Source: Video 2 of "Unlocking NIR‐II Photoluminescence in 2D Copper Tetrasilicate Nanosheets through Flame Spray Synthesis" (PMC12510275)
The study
The authors make copper tetrasilicate nanosheets, pigment particles that fluoresce in the near infrared, and test them as contrast agents for imaging the mouse brain from outside the skull.

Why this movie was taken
It belongs to the test of nanosheets as a label for single immune cells. Human macrophages (differentiated from THP-1 monocytes) were loaded with PEG-coated nanosheets, fixed with PFA, and injected into an anaesthetised athymic nude mouse with the scalp removed and the skull intact. A short-wave infrared camera views the head under 808 nm laser light through a 950 nm long-pass filter, so bright signal should report nanosheet fluorescence; camera noise and background are also present. Left panel: "Raw data". Right panel: the same recording "After background removal". The red mark appears to point out a spot of interest; the paper does not explain it. The camera rate given for these experiments is 69 frames per second; whether each movie frame is one camera frame is not stated. No clock or scale bar is shown.

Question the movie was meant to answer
Can signal from individual labelled cells be seen in the raw and background-subtracted images, and does it change position over time?

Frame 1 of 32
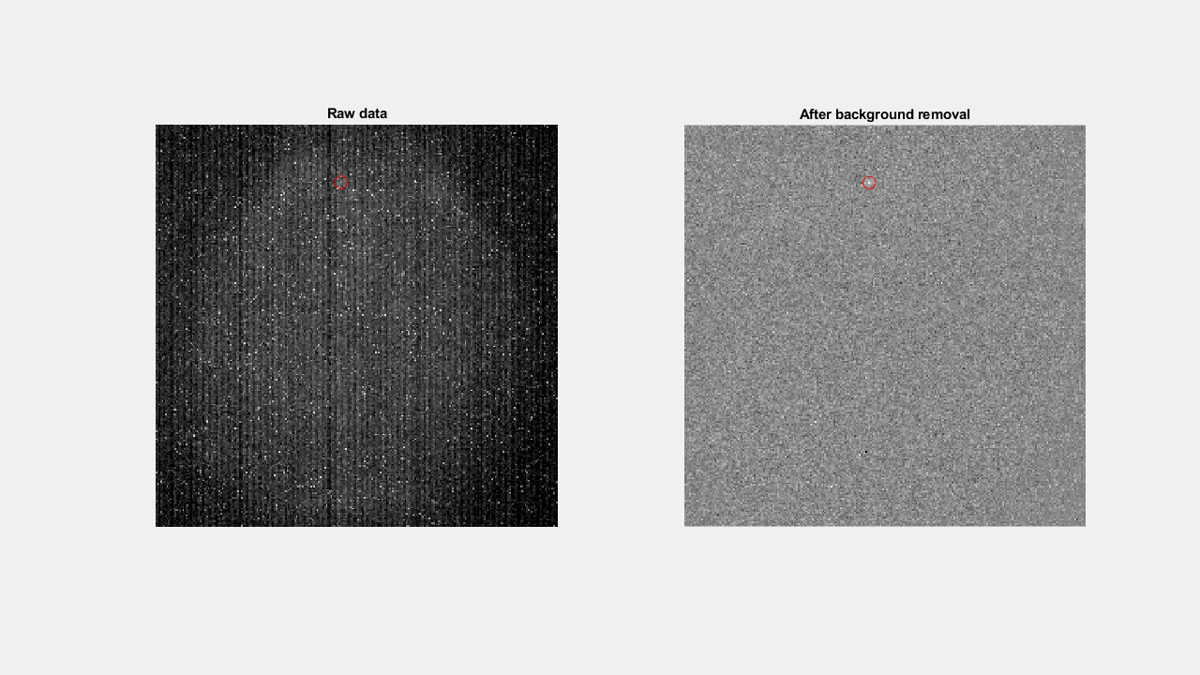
The system is the cerebral circulation of an anaesthetised mouse, seen through intact skull, carrying human macrophages as passive cargo. Living macrophages engulf particles, which is probably how these cells took up their PEG-coated nanosheets, but PFA has since cross-linked their proteins. They can no longer crawl, adhere actively or respond to chemokines, so any displacement must come from blood flow or from movement of the animal. The injection route is not given; if the cells entered the blood, large vessels should carry them quickly, while capillaries, narrower than a typical macrophage, could trap them. Copper ions in the silicate lattice absorb the 808 nm light and emit in the near infrared, where tissue and bone scatter less than in the visible, though the skull still blurs a cell into a small spot.

At this moment the head gives only a broad, dim glow in the raw data, and no vessels can be traced; the many sharp specks there are mostly fixed sensor pixels, since subtraction removes them. What remains is noise plus a compact bright spot inside the mark, a candidate labelled cell. One frame cannot show whether it moves, and subtraction could also erase cells that are lodged and still.

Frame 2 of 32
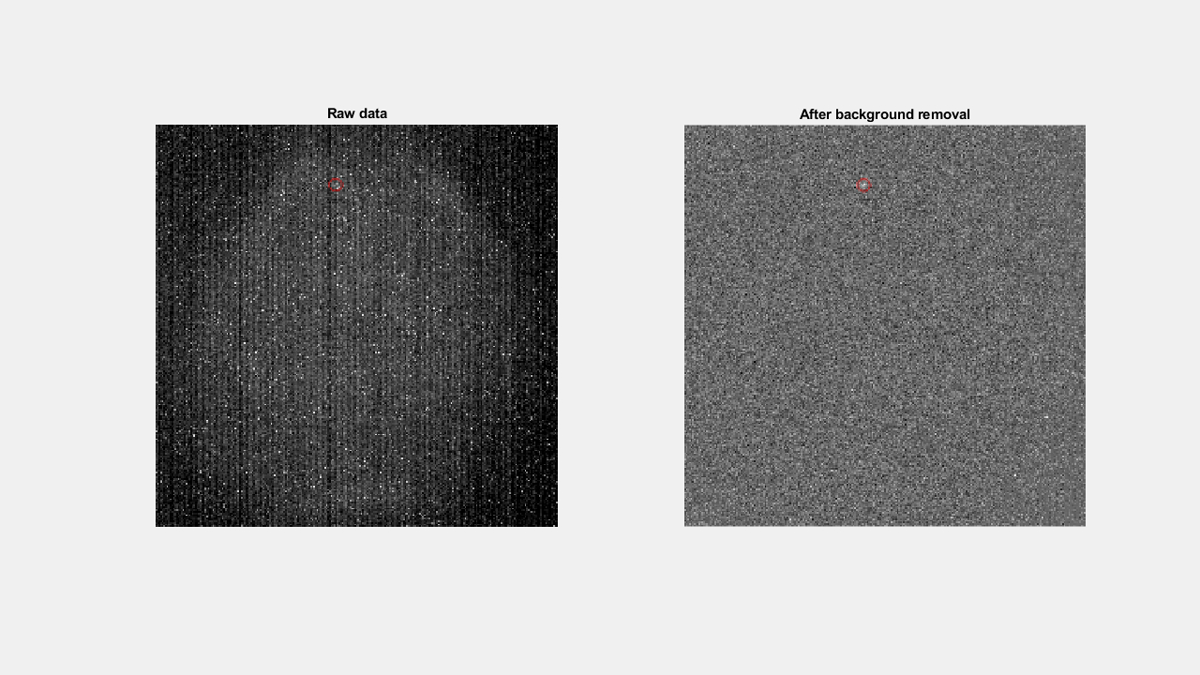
The candidate macrophage has probably been carried a short way by blood. Its compact nanosheet signal has left its first position and reappears inside the relocated mark, a step of roughly 2% of the width of the head's glow and mostly sideways. A fixed cell cannot crawl, and the head glow shows no obvious matching shift, so flow fits better than movement of the animal, although such a diffuse edge could hide a small one.

If the glow spans about a centimetre, the step is near 0.2 mm. If these are consecutive camera frames, that means around 10 mm/s, plausible for a larger surface vessel and much too fast for a capillary. Both figures are guesses.

Two positions do not make a track: other isolated bright specks also appear after subtraction, so chance noise remains possible. In the raw data the marked signal is hardly separable from sensor specks. The overall darkening after subtraction is probably display rescaling, not lost fluorescence.

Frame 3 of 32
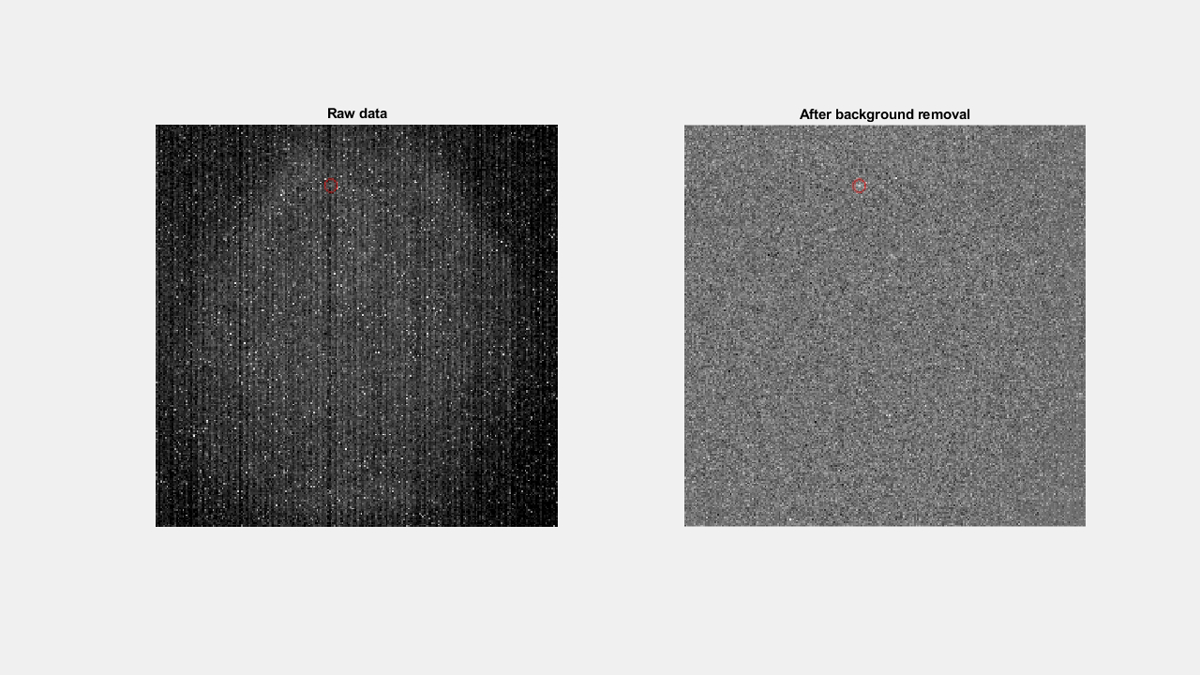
The candidate macrophage is probably still being carried along a vessel. Its nanosheet signal moves sideways again, by about 1.5% of the width of the head's glow, and the glow shows no clear shift with it. On the same assumed scale and frame rate, the speed stays near 10 mm/s. A similar second step suits a cell riding in flow, and a lodged cell should not show it. Two steps are too few to reveal heartbeat-driven changes: an anaesthetised mouse heart typically takes several such frames per beat.

If the glow's long axis is the head's, the cell is crossing the head, so a surface branch fits better than the sagittal sinus, which runs along the midline.

The spot looks fainter now, but noise or a slightly deeper path could explain that. Bright specks elsewhere do not recur in place, which weakly favours a real cell, although a mark that follows the nearest bright spot could link chance noise.

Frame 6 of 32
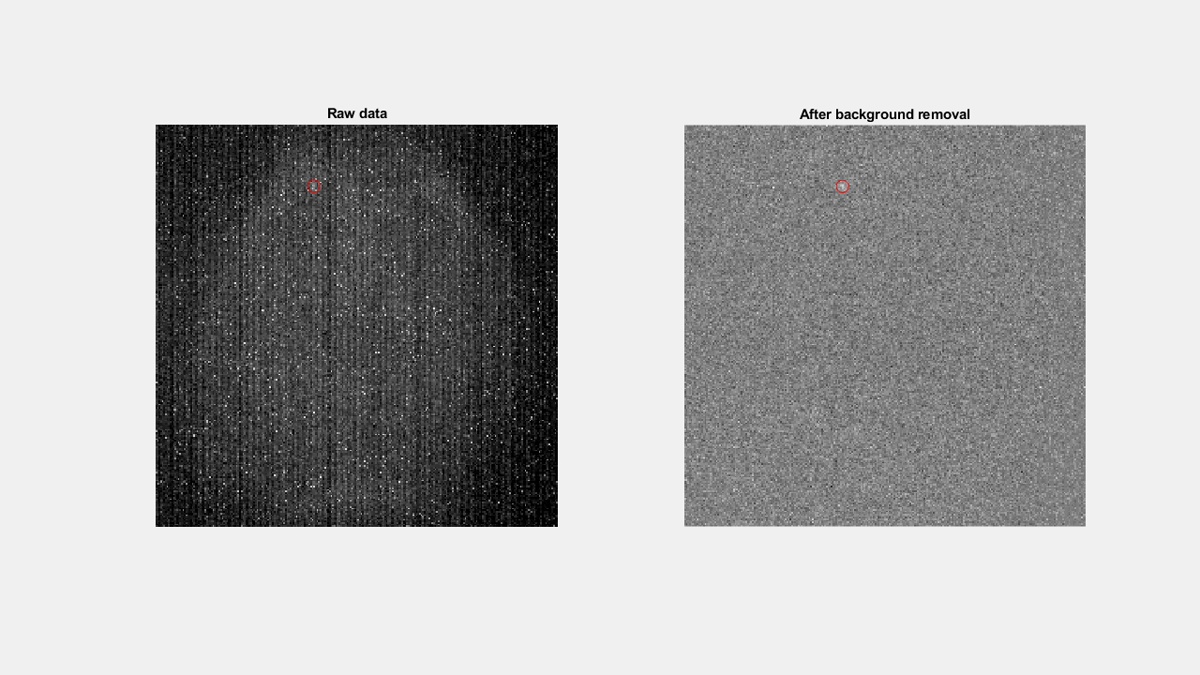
The candidate macrophage is still being carried smoothly by blood. Its signal takes three more steps in the same sideways direction, each about 1.5 to 2% of the width of the head's glow, with almost no deviation, while the glow stays put. Chance specks linked by the mark should wander, so a cell held on course by a vessel now fits clearly better. Under the earlier scale and frame-rate guesses, its speed remains near 10 mm/s. If a heartbeat takes about 7 to 10 frames, as is typical, the run is still too short to rule out pulsatile flow.

The cell is moving away from the apparent midline, toward the edge of the head. That argues against a vein draining inward to the sagittal sinus; an outward-running artery or a laterally draining vein or sinus is possible, but no vessel is visible to decide.

The nanosheet signal brightens, dims and recovers without a trend, so the earlier fading probably reflected noise rather than a deeper path.

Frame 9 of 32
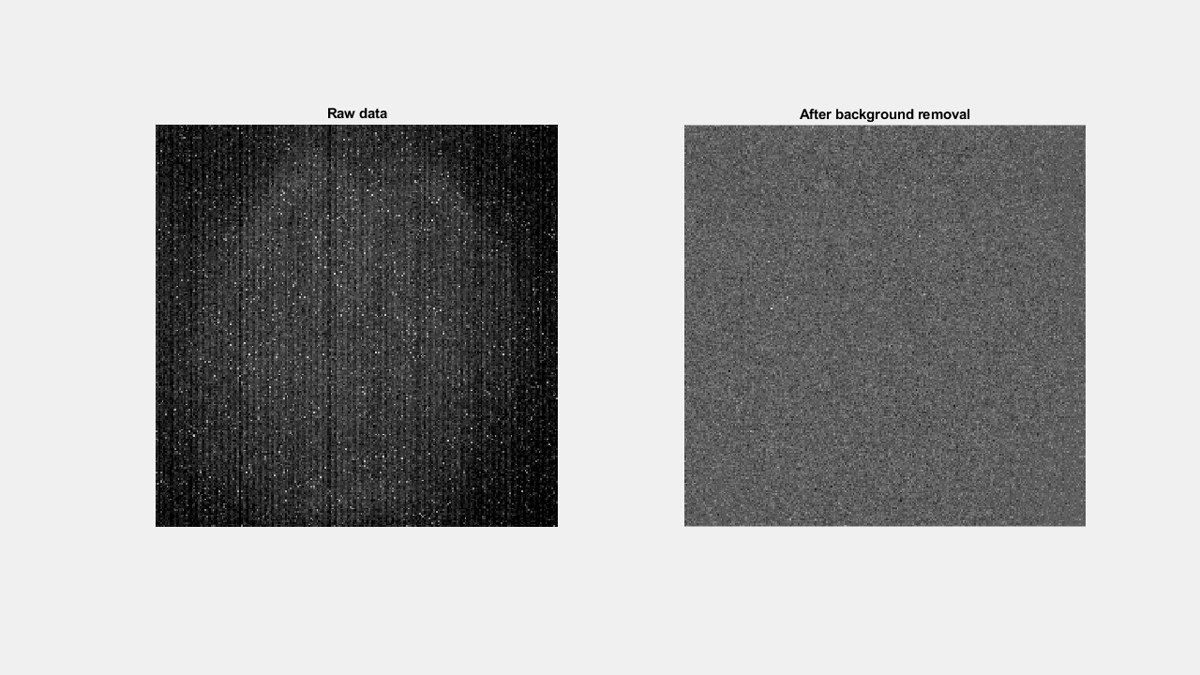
The candidate macrophage is still travelling in the blood, although its nanosheet signal is weakening. It takes three more outward steps, averaging about 2% of the head glow's width, so its speed of around 12 to 13 mm/s on the assumed scale and frame rate holds within locating error. The mark disappears for the last two frames, yet in each of them the strongest cell-sized patch anywhere on the head lies close to where the earlier steps predict. Chance noise is unlikely to land there twice, so losing the mark does not mean that the cell stopped or left.

The dimming would suit a vessel dipping deeper or passing beneath thicker bone, though noise also makes the signal fluctuate. Lodging does not fit continued forward progress. Bleaching is very unlikely, as these silicate nanosheets keep their emission through hours of illumination (PMC7083911).

The spacing shows no clear heartbeat, but the track is still only about one typical beat long. The darker subtracted image probably reflects rescaling around an isolated bright speck, not loss of tissue fluorescence.

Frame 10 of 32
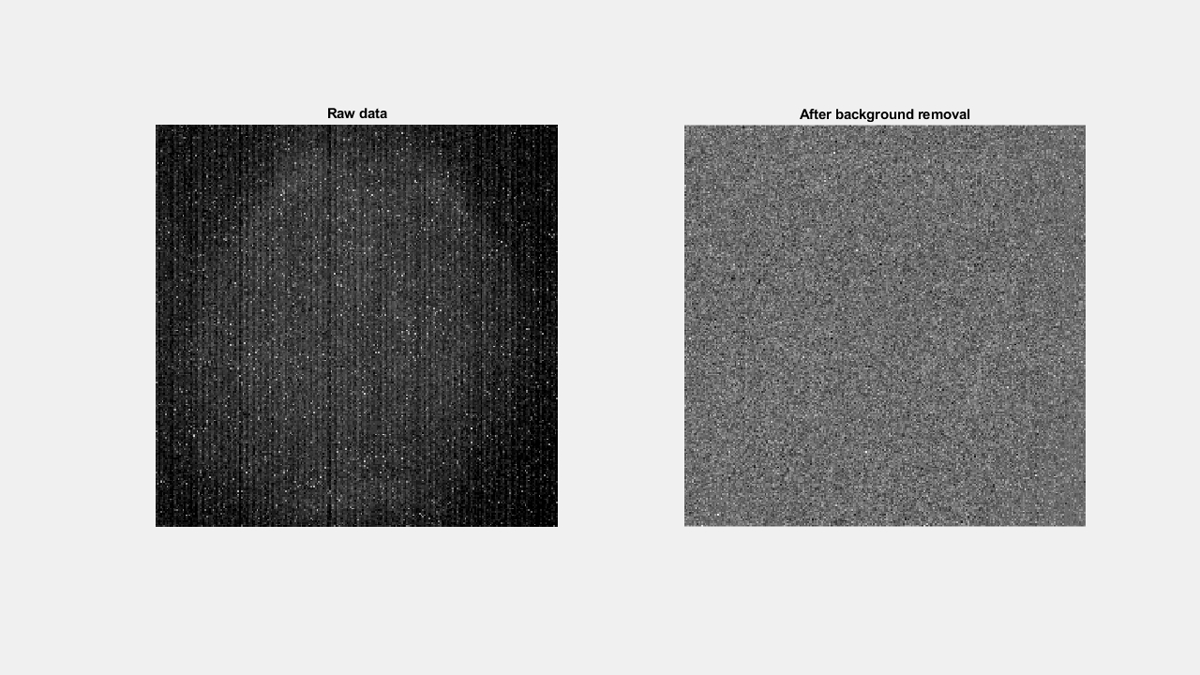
The candidate macrophage is probably carried one step farther outward by blood, at the edge of what can be detected. A weak, broad nanosheet patch lies about 2% of the head glow's width beyond the last position, on the same straight course, so the cell shows no sign of slowing or lodging. The patch is only just stronger than the best noise elsewhere; its place on the predicted line is what supports it.

Over nine steps the cell has now covered about 16% of the glow's width, near 1.6 mm on the assumed scale, at an average around 12 mm/s. A straight, steady run away from the apparent midline suits one sizeable vessel, either an outward-running artery or a laterally draining vein or sinus. In other work, red cells in mouse cortical capillaries move at a median of about 0.5 to 1.4 mm/s (PMC9191662), so a capillary is very unlikely unless the scale is badly wrong.

The broadening and dimming would suit greater depth or more strongly scattering bone. The head's glow stays in place, so the animal has not visibly moved.

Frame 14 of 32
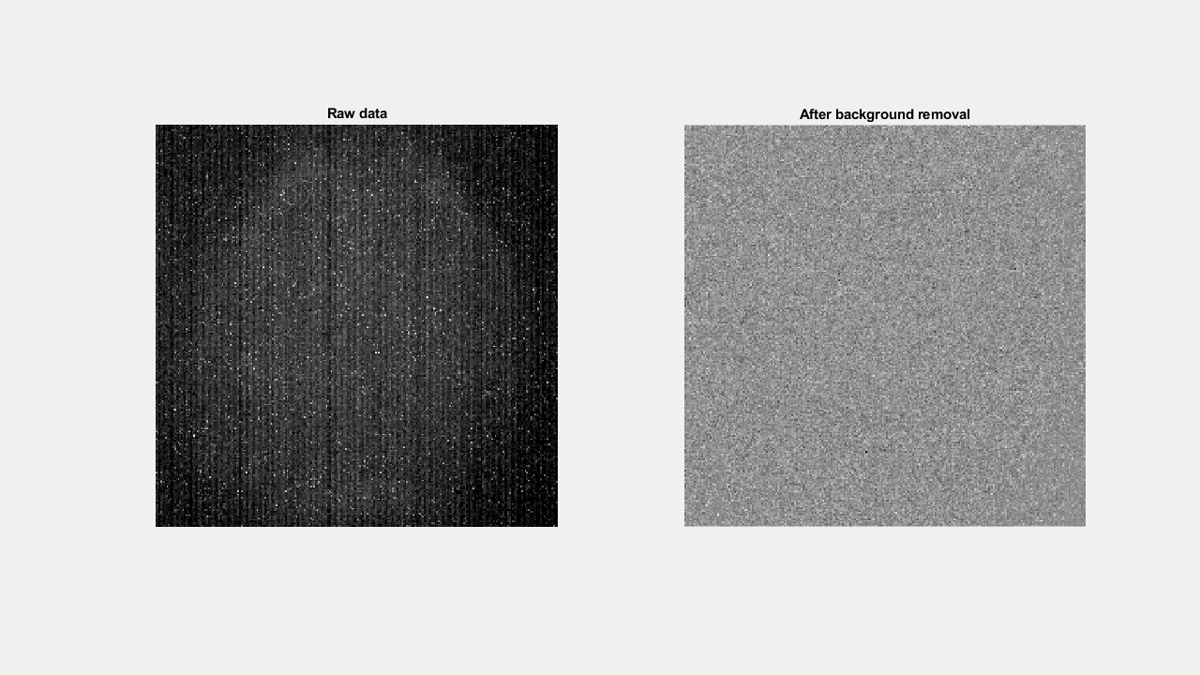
The first labelled macrophage can no longer be followed outward, and a second may be entering a vessel elsewhere. No clear signal stands where the first cell's next step would have taken it, and no spot persists at its last position. That gives lodging no support, though a cell blurred into the noise, or removed with the background, could escape notice. At its earlier pace it would have covered another 6 to 8% of the head glow's width, probably deeper or under more strongly scattering tissue.

Midway through these frames a faint patch appears about halfway between the apparent midline and the edge of the head, well toward the wider end from the first track. It shifts slightly toward the midline, then sinks into noise. Two weak positions do not make a track, and noise elsewhere briefly reaches the same strength, so this is only a hint of another cell.

If these are consecutive camera frames, four frames last only about 60 ms, too short to judge how often cells pass. The head's glow stays put, and the paler subtracted image probably reflects display rescaling around a dark outlier pixel.

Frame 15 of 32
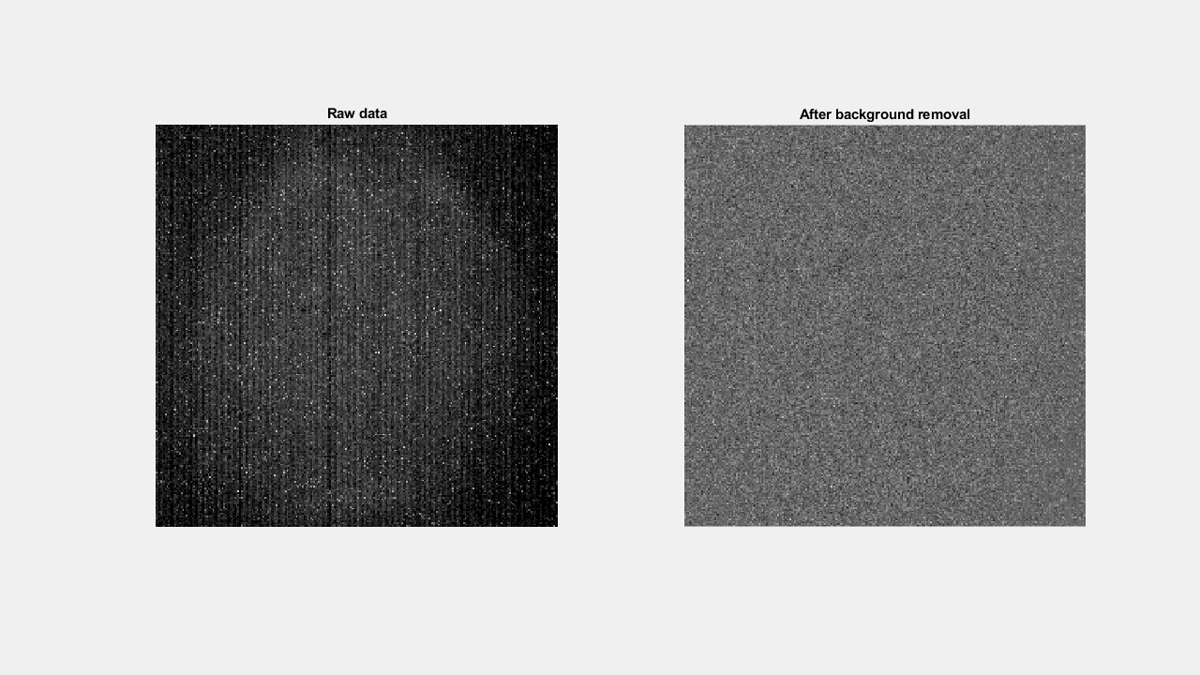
A second labelled macrophage is possibly being carried inward by blood, but its signal is still too weak to be sure. A faint nanosheet patch stands close to where the patch of a few frames ago would be after drifting a little farther toward the apparent midline. Three weak appearances on one short course favour a moving cell more than one chance cluster did, although another noise patch in this frame is just as strong. Nothing persists along the first cell's path, so that cell has gone from view.

Cells this dim would be expected if some travel deep or carry few nanosheets. Their arrivals may also be rare: in other work, most large cells such as mesenchymal stromal cells become trapped in the lungs after intravenous injection (PMC7933415, PMC10464485), and PFA-stiffened macrophages would probably squeeze through even less easily. That filter applies here only if the injection was venous, which is not stated.

The head's glow is unchanged, giving no sign of movement by the animal.

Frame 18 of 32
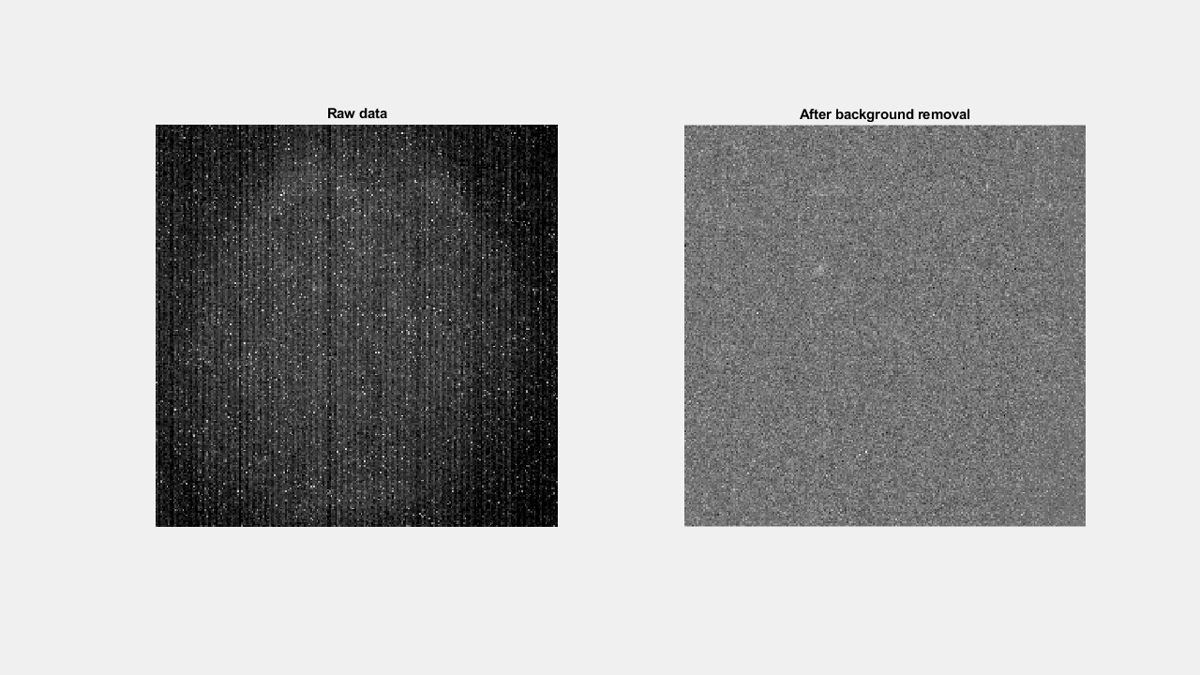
A second labelled macrophage is now in view, probably carried inward through a cerebral vessel. A spread nanosheet patch between the apparent midline and the edge of the head stands out in all three frames as the strongest cell-sized signal on the head. It lies a little inward of the faint patch of a frame ago, shifts only slightly in the next frame, then brightens and moves about 2% of the head glow's width toward the midline. Its width of several pixels fits a cell blurred by the skull, not an isolated sensor speck. It is unlikely to be the first cell, which was moving outward along a line far nearer the glow's narrower end.

The small first displacement could mean slow or pulsing flow, or travel mostly toward the camera, but the centre of so faint a patch is uncertain by a good part of a step. Brief lodging is possible, but two steps cannot establish it.

Inward movement would suit a vein draining to the sagittal sinus, or an artery climbing over the cortex toward the midline; no vessel is visible. No mark confirms this cell, and the head glow stays put.

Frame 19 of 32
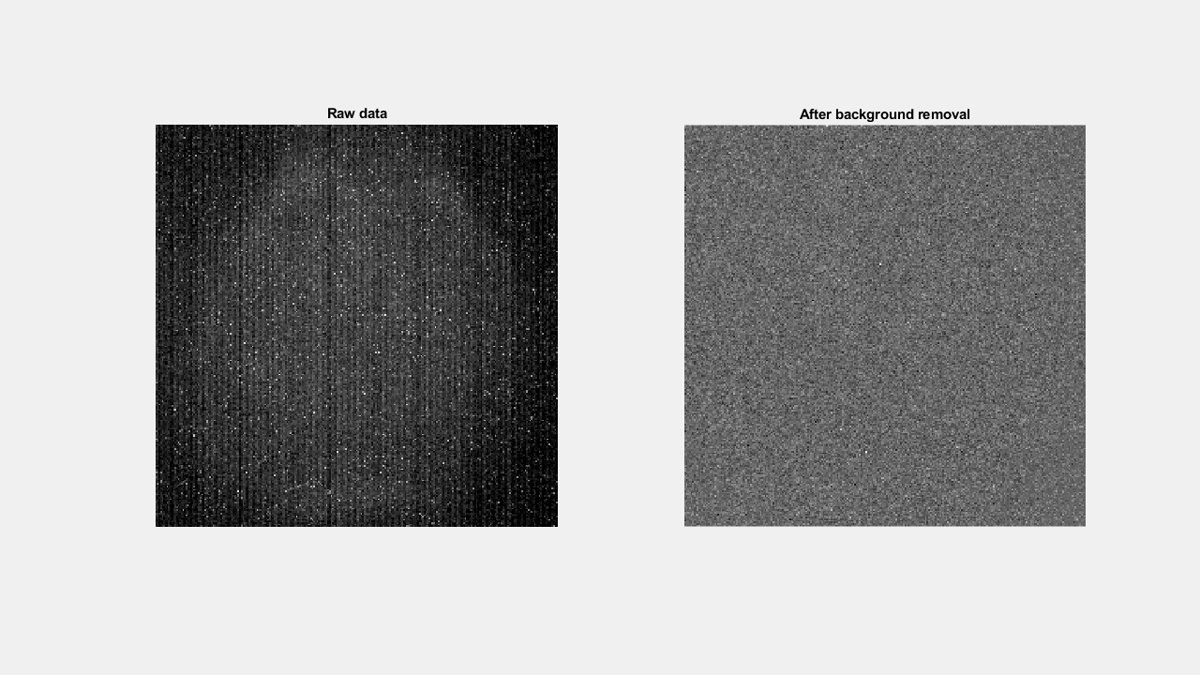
The second macrophage dims sharply but probably keeps moving inward with the blood. The bright nanosheet patch of the last frame has left its position, which argues against a lodged cell, and a much weaker patch lies slightly farther toward the apparent midline, close to where the recent steps would place it. Noise elsewhere reaches similar strength, so this position rests on its place along the course more than on brightness.

A loss of more than half the signal in one frame could mean that the cell passed under a more strongly scattering patch of bone or briefly deeper, or that noise happened to pull it down. Bleaching would not act this fast in such a photostable label. A vein draining toward the sagittal sinus remains plausible from the heading alone.

A sharp speck well away from the patch stays in exactly the same place; it is about one pixel wide, so it is probably a residual sensor pixel, since light from a trapped cell should be blurred wider by the skull. The head glow does not visibly move.

